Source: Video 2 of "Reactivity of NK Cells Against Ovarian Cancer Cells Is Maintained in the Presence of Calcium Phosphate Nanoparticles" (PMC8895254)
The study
The authors co-culture human natural killer (NK) cells from healthy donors' blood with ovarian cancer cell lines and calcium phosphate nanoparticles, which are candidate drug carriers, and test whether the particles affect NK cell activity against the cancer cells.

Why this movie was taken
It is one of a pair comparing nanoparticles sonicated just before use with particles stored in water for weeks and not sonicated. From file order and the caption this is probably the sonicated preparation, but no label confirms it. SKOV3 cancer cells are loaded with calcein (green, a live-cell dye); NK cells carry no dye and show only in transmitted light (grey), added 1:1; nanoparticles carry Cy5 (red). The particle coating is not stated. Single widefield view, 20x objective, one image every 4 min; the stated duration is 3.8 h, although 50 frames at 4 min would span about 3.3 h. No scale bar or clock.

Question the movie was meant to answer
How are the nanoparticles distributed over time, and what do the NK cells do in relation to the particles and the cancer cells?

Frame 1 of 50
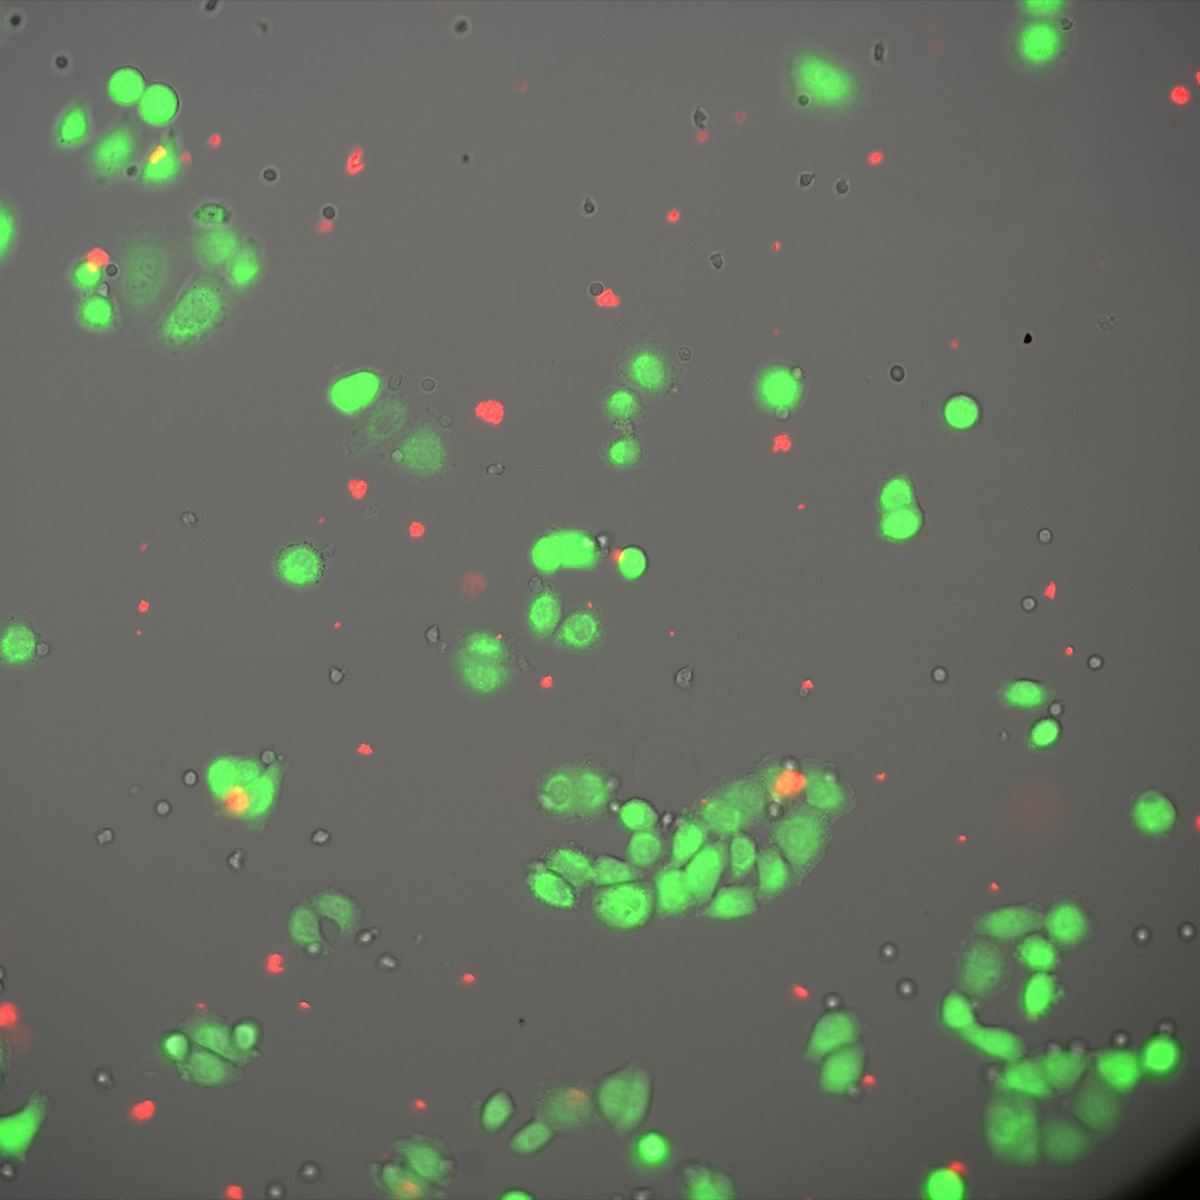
The co-culture pairs SKOV3 ovarian cancer cells with NK cells, small lymphocytes that normally crawl over targets, weigh activating against inhibitory surface signals, and deliver perforin and granzymes through a tight contact. SKOV3 cells keep calcein only while their membranes are intact, so abrupt dye loss would suggest lysis. The experiment asks where Cy5-labelled calcium phosphate particles go, and whether NK cells pick them up, ignore them or still engage cancer cells.

At the start most SKOV3 cells hold calcein, both in cohesive epithelial islands and as singles or pairs. The compact, very bright cells are probably rounded and thick, either loosely attached, dividing or stressed; a few flat, dim cells may be poorly loaded or already leaking. The unlabelled small cells, presumably NK cells, are mostly dispersed. Many are round, some irregular as if already crawling, and several touch cancer cells, though one frame cannot separate a synapse from chance contact.

Single nanoparticles are usually too small to resolve here, so the discrete Cy5 spots are probably agglomerates, already present whichever preparation this is. Most lie in cell-free space; some sit beside small cells, and a few large ones overlap SKOV3 cells, where widefield imaging cannot distinguish surface binding from uptake.

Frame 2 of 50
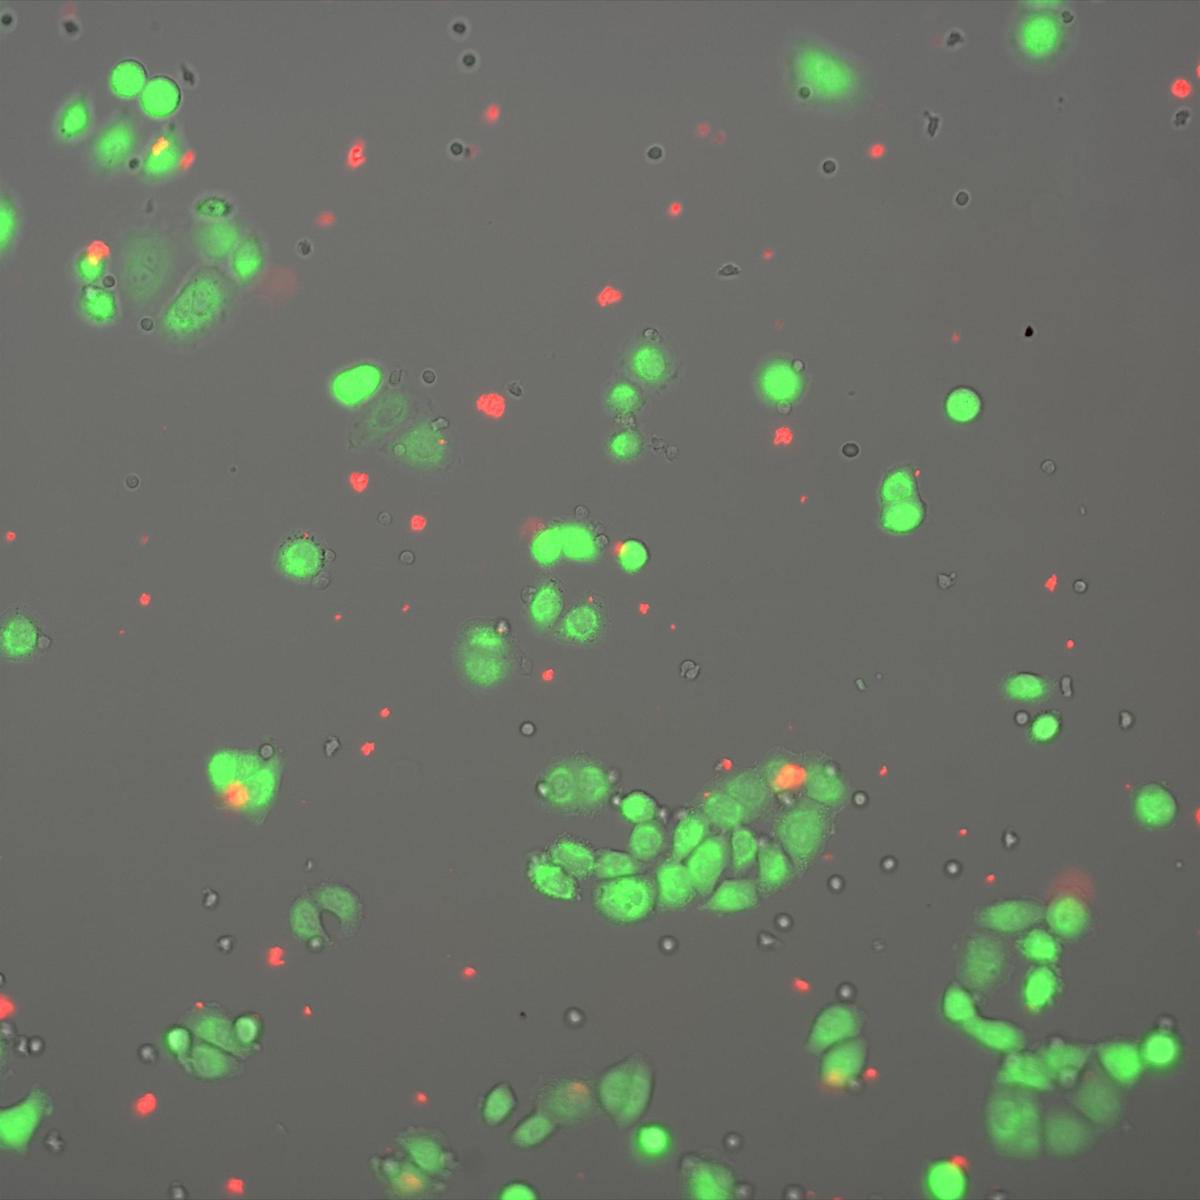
NK cells are redistributing quickly while the SKOV3 cells hold their positions. Most small cells in open areas cannot be matched to their earlier positions after 4 min, and more now lie below the central island. Crawling probably explains part of this, but loosely attached cells may also be settling or drifting. No SKOV3 cell clearly loses calcein, so there is no sign of lysis yet.

Most Cy5 agglomerates stay put, as expected if they have settled on the substrate. Others appear in new places, including on the lower cancer-cell pair, and blurred ones lie above focus, so delivery by sedimentation is probably continuing.

Two small cells that had been beside agglomerates in the upper field are no longer there, while the particles remain, so proximity need not mean stable capture. By contrast, a particle–small-cell pair is missing from open space and a similar pair now sits at the central island's edge. An NK cell may have carried its particle there, but this interval cannot prove they are the same pair.

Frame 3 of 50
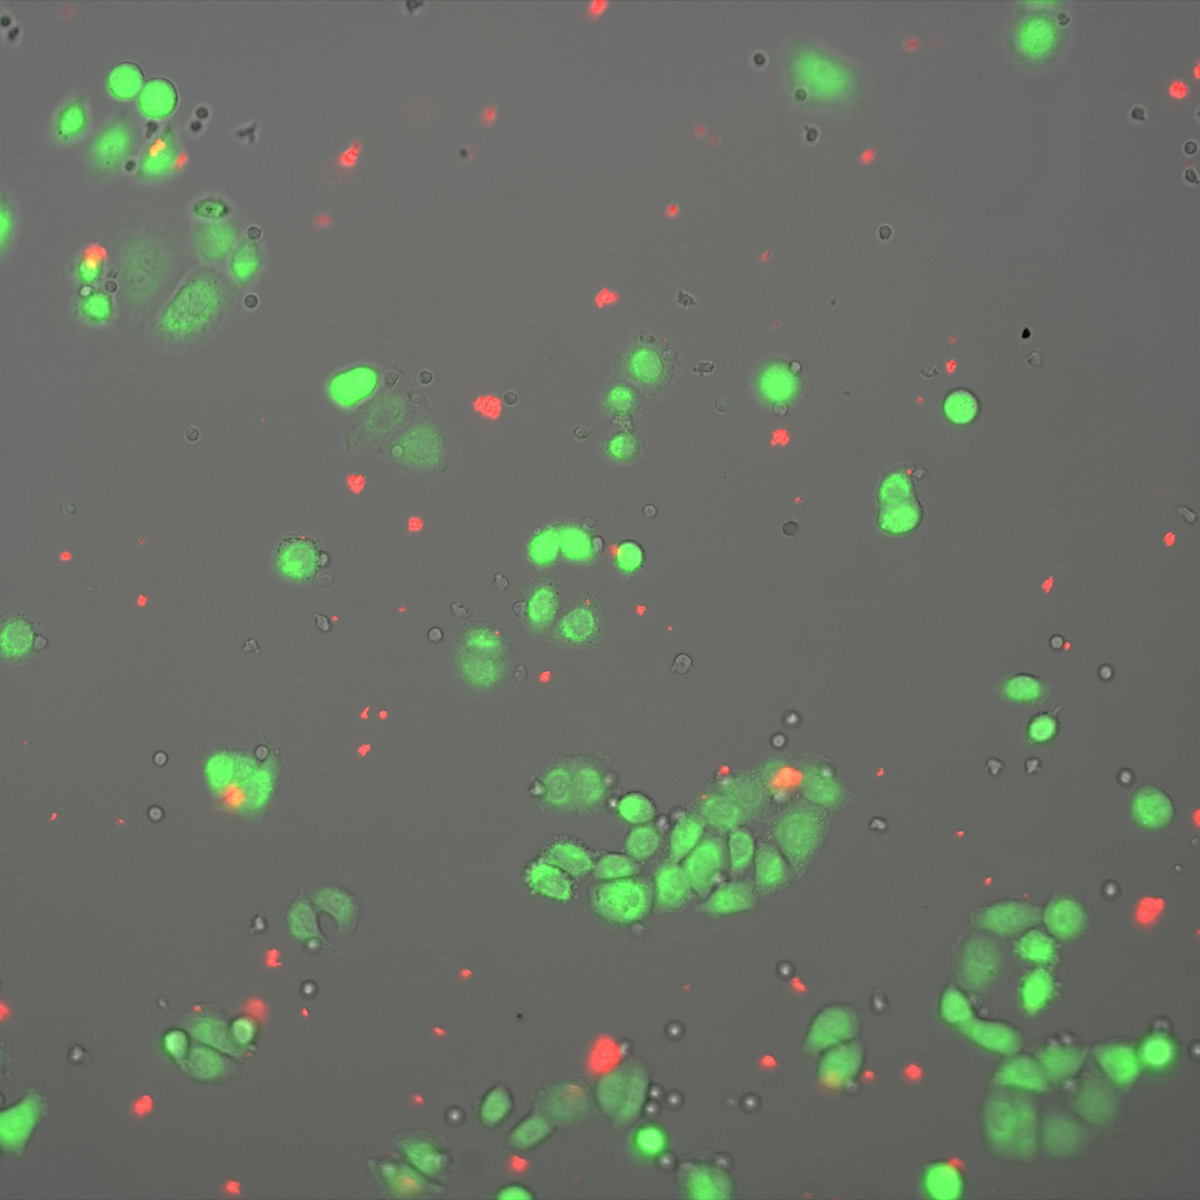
NK cells in contact with SKOV3 cells are holding on while those in open space keep redistributing. Small cells stay at the edges of several isolated cancer cells, suggesting adhesion, though not yet a lytic synapse. One now appears on or between cells in the lower part of the central island. Most of the group below that island has gone, so the gathering noted in the last frame was transient; crawling and fluid drift could both contribute. No SKOV3 cell shows abrupt calcein loss.

Agglomerates are still arriving. The blurred Cy5 signal over the top of the right-hand island has gone and a compact aggregate lies in nearby open space, possibly the same one having drifted and settled. A large aggregate is newly beside a lower cancer-cell pair, with a small cell touching it. Near the right side, another small cell has come alongside an agglomerate that was already there and stayed put. That is an encounter; uptake or transport is not shown.

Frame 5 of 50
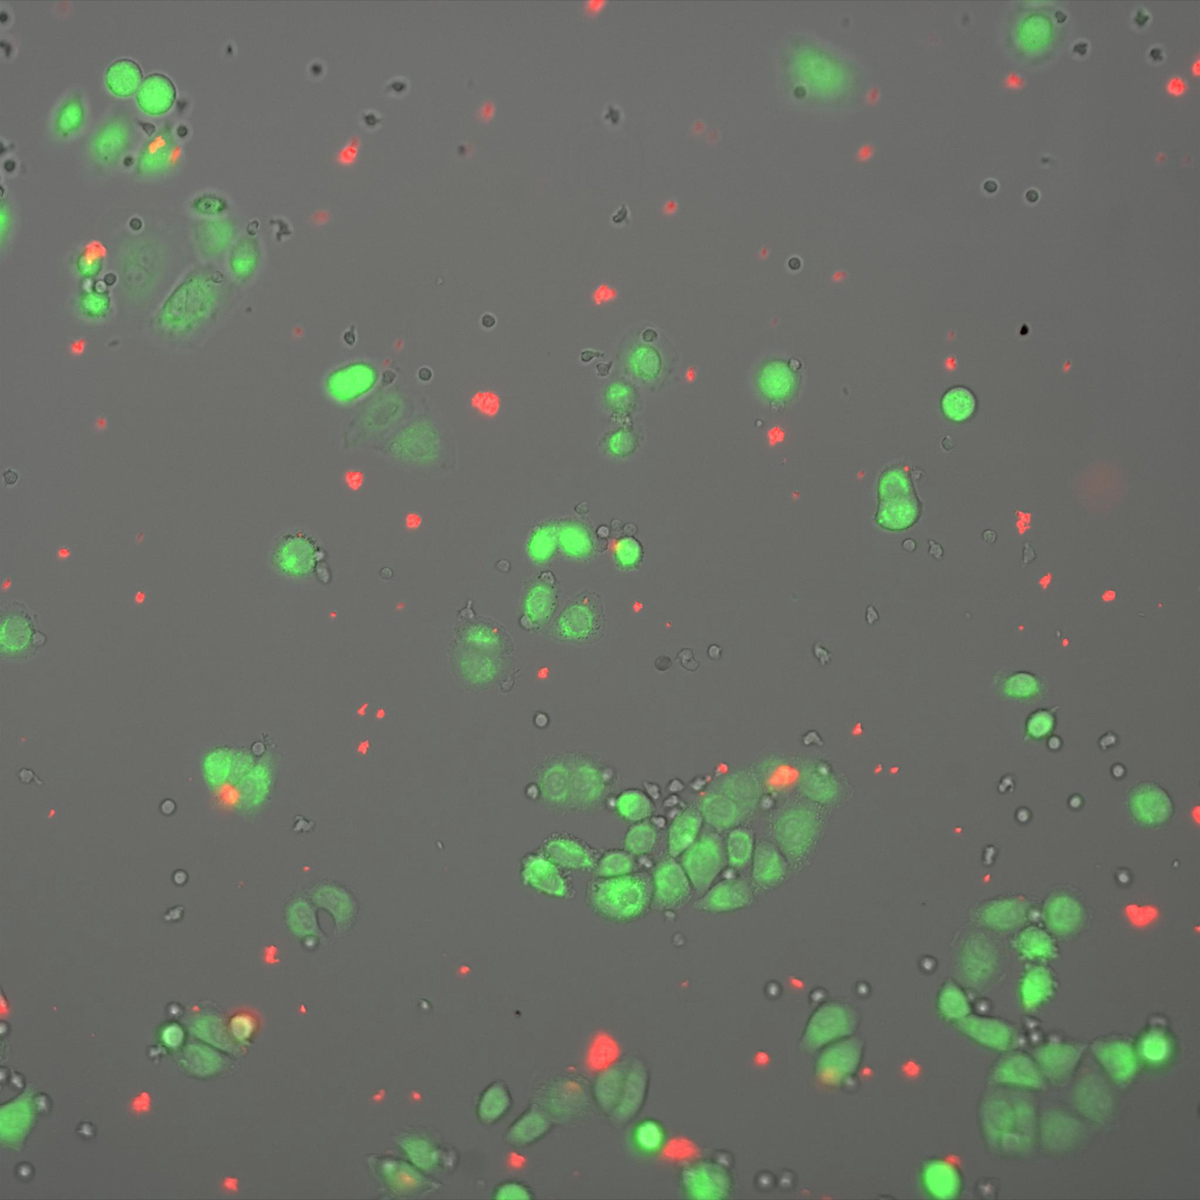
NK cells are collecting along the concave upper edge of the central SKOV3 island. A few small cells there have become a group of roughly eight over about 8 min, building in both 4-min steps. Many are angular rather than round, which fits crawling cells slowed by adhesion to tumour cells, probably through integrins. The pocket could also trap drifting cells. The neighbouring SKOV3 cells dim no more abruptly than cells elsewhere, so the gathering has not yet produced visible lysis. The whole field has lost about a third of its calcein signal since the first frame, probably through bleaching with some leakage, so killing has to be judged as a sudden loss relative to neighbours.

The NK cell that had come alongside the agglomerate near the right side is gone, while the particle remains. Another has left the large agglomerate in the upper middle field. These encounters were brief and without detectable pickup.

Cy5 agglomerates keep arriving in open areas. The blurred one beside the lower-left SKOV3 cluster now overlaps a rounded cell there, and a large one lies newly beside a bright cell near the lower edge. Settling or drift probably delivered both; overlap alone does not establish uptake.

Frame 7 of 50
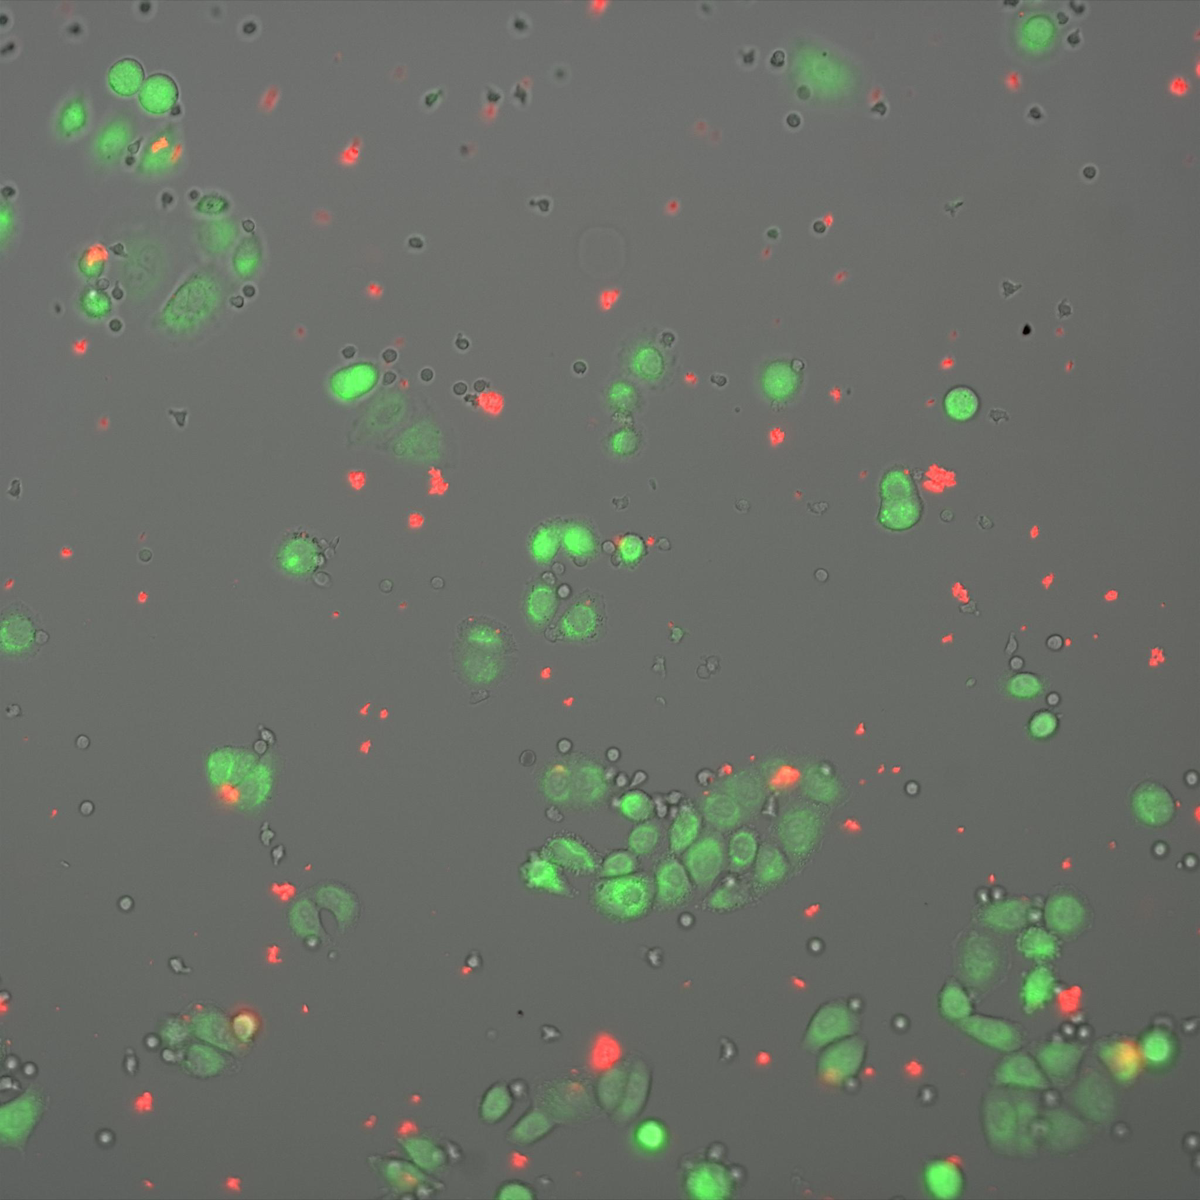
The first strong candidates for SKOV3 killing are two cells that lose calcein in the same 4-min step. In the lower-left cluster, a small, bright, rounded cell with an irregular NK-sized cell against it loses about half its calcein and spreads into a dim, grainy body. At the central island's lower edge, another SKOV3 cell also loses about half, turns granular and then contracts; a small cell had been lodged against it for about 12 min. Nearby cells fade by only 10–30% in that step. Such a sudden loss fits membrane rupture, probably after perforin and granzyme delivery, though contact alone cannot exclude death from another cause. Neither cell empties, but residual dye does not prove survival: in other work, NK-lysed tumour cells kept calcein in their debris (PMC4619620).

NK cells remain in the island's upper pocket, where neighbouring SKOV3 cells still hold dye, so crowding does not predict lysis. A few small bodies now carry faint calcein: perhaps tumour fragments, or NK cells with acquired material.

Large agglomerates newly lie beside the right-hand cell pair and over the right-hand island. The one near the bright lower-edge cell has gone, so that contact was transient. Neither damaged cell carries an obvious large agglomerate.

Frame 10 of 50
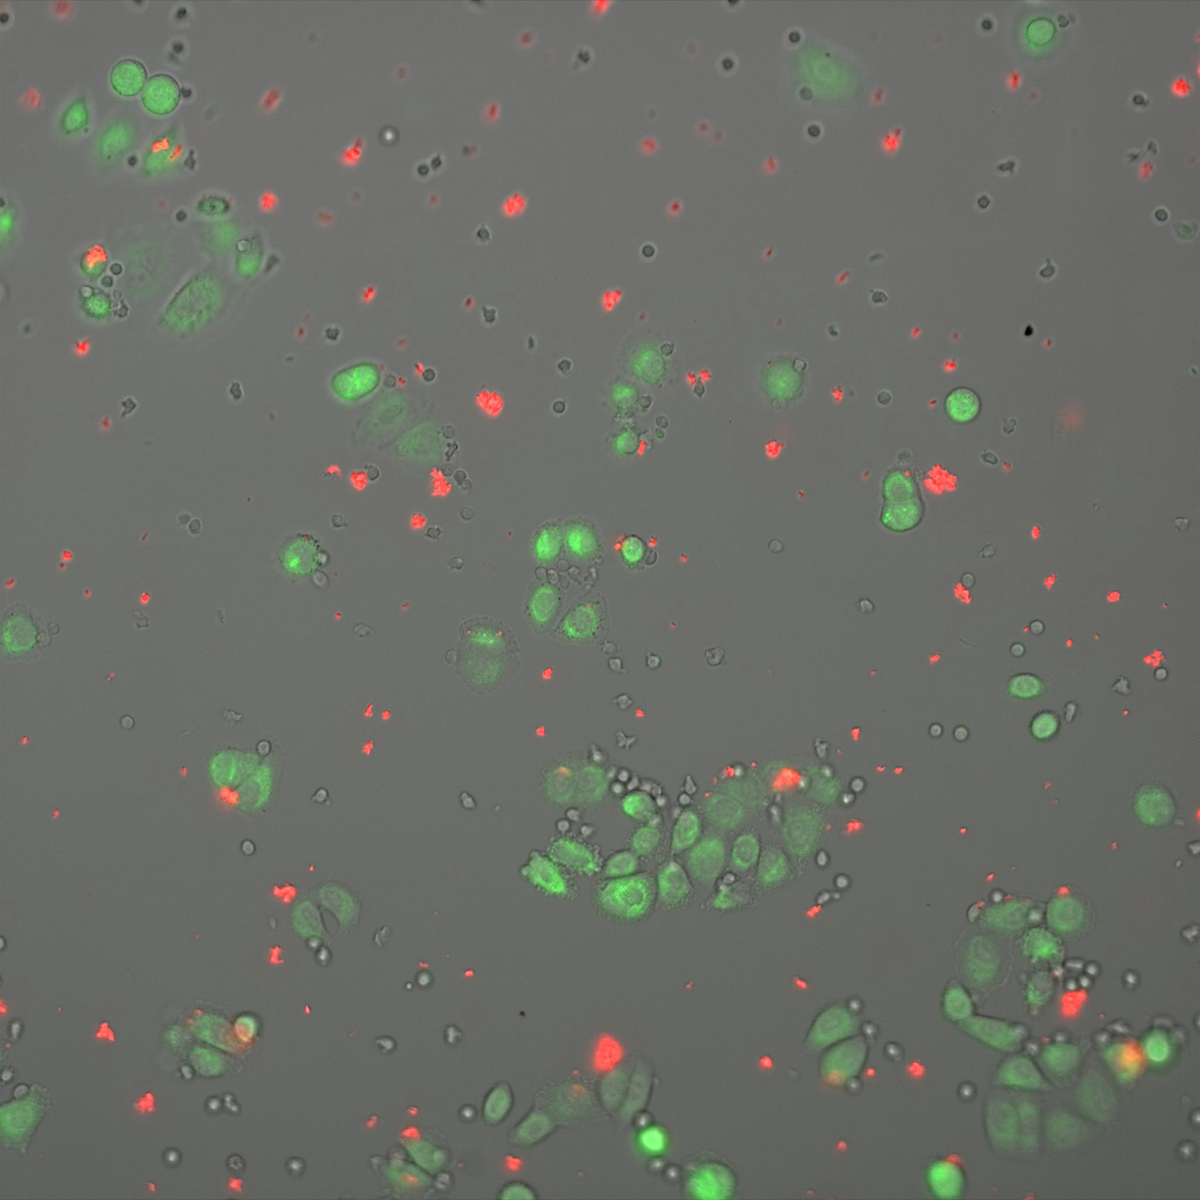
Another SKOV3 cell, in the right-hand island, now looks killed, with the most abrupt loss so far. The spiky, calcein-bright cell beside the large agglomerate keeps its dye for one more step, then loses about four-fifths of it within a single 4-min interval and leaves a dim, grainy body. An NK-sized cell had sat between it and the agglomerate since the agglomerate landed, and several more now gather, so NK-induced membrane rupture is likely. The agglomerate touches the same site, so a particle contribution cannot be excluded; at least its presence has not kept NK cells away. Near the upper left, a small cancer cell flanked by NK cells dims only as fast as unattacked cells elsewhere, so prolonged contact there has not yet produced a detectable loss.

NK cells remain along the central island's upper pocket and now also fill its left-hand recess, as well as the gap between four cancer cells above. Persistence in these niches favours adhesion over passing drift. Most adjacent SKOV3 cells retain calcein. The two cells that dropped earlier are down to about a quarter of their level before the loss, well below most neighbours, and do not recover.

Cy5 agglomerates continue to appear in open areas. NK cells come and go beside the one below the central island, which stays put, again without clear pickup.

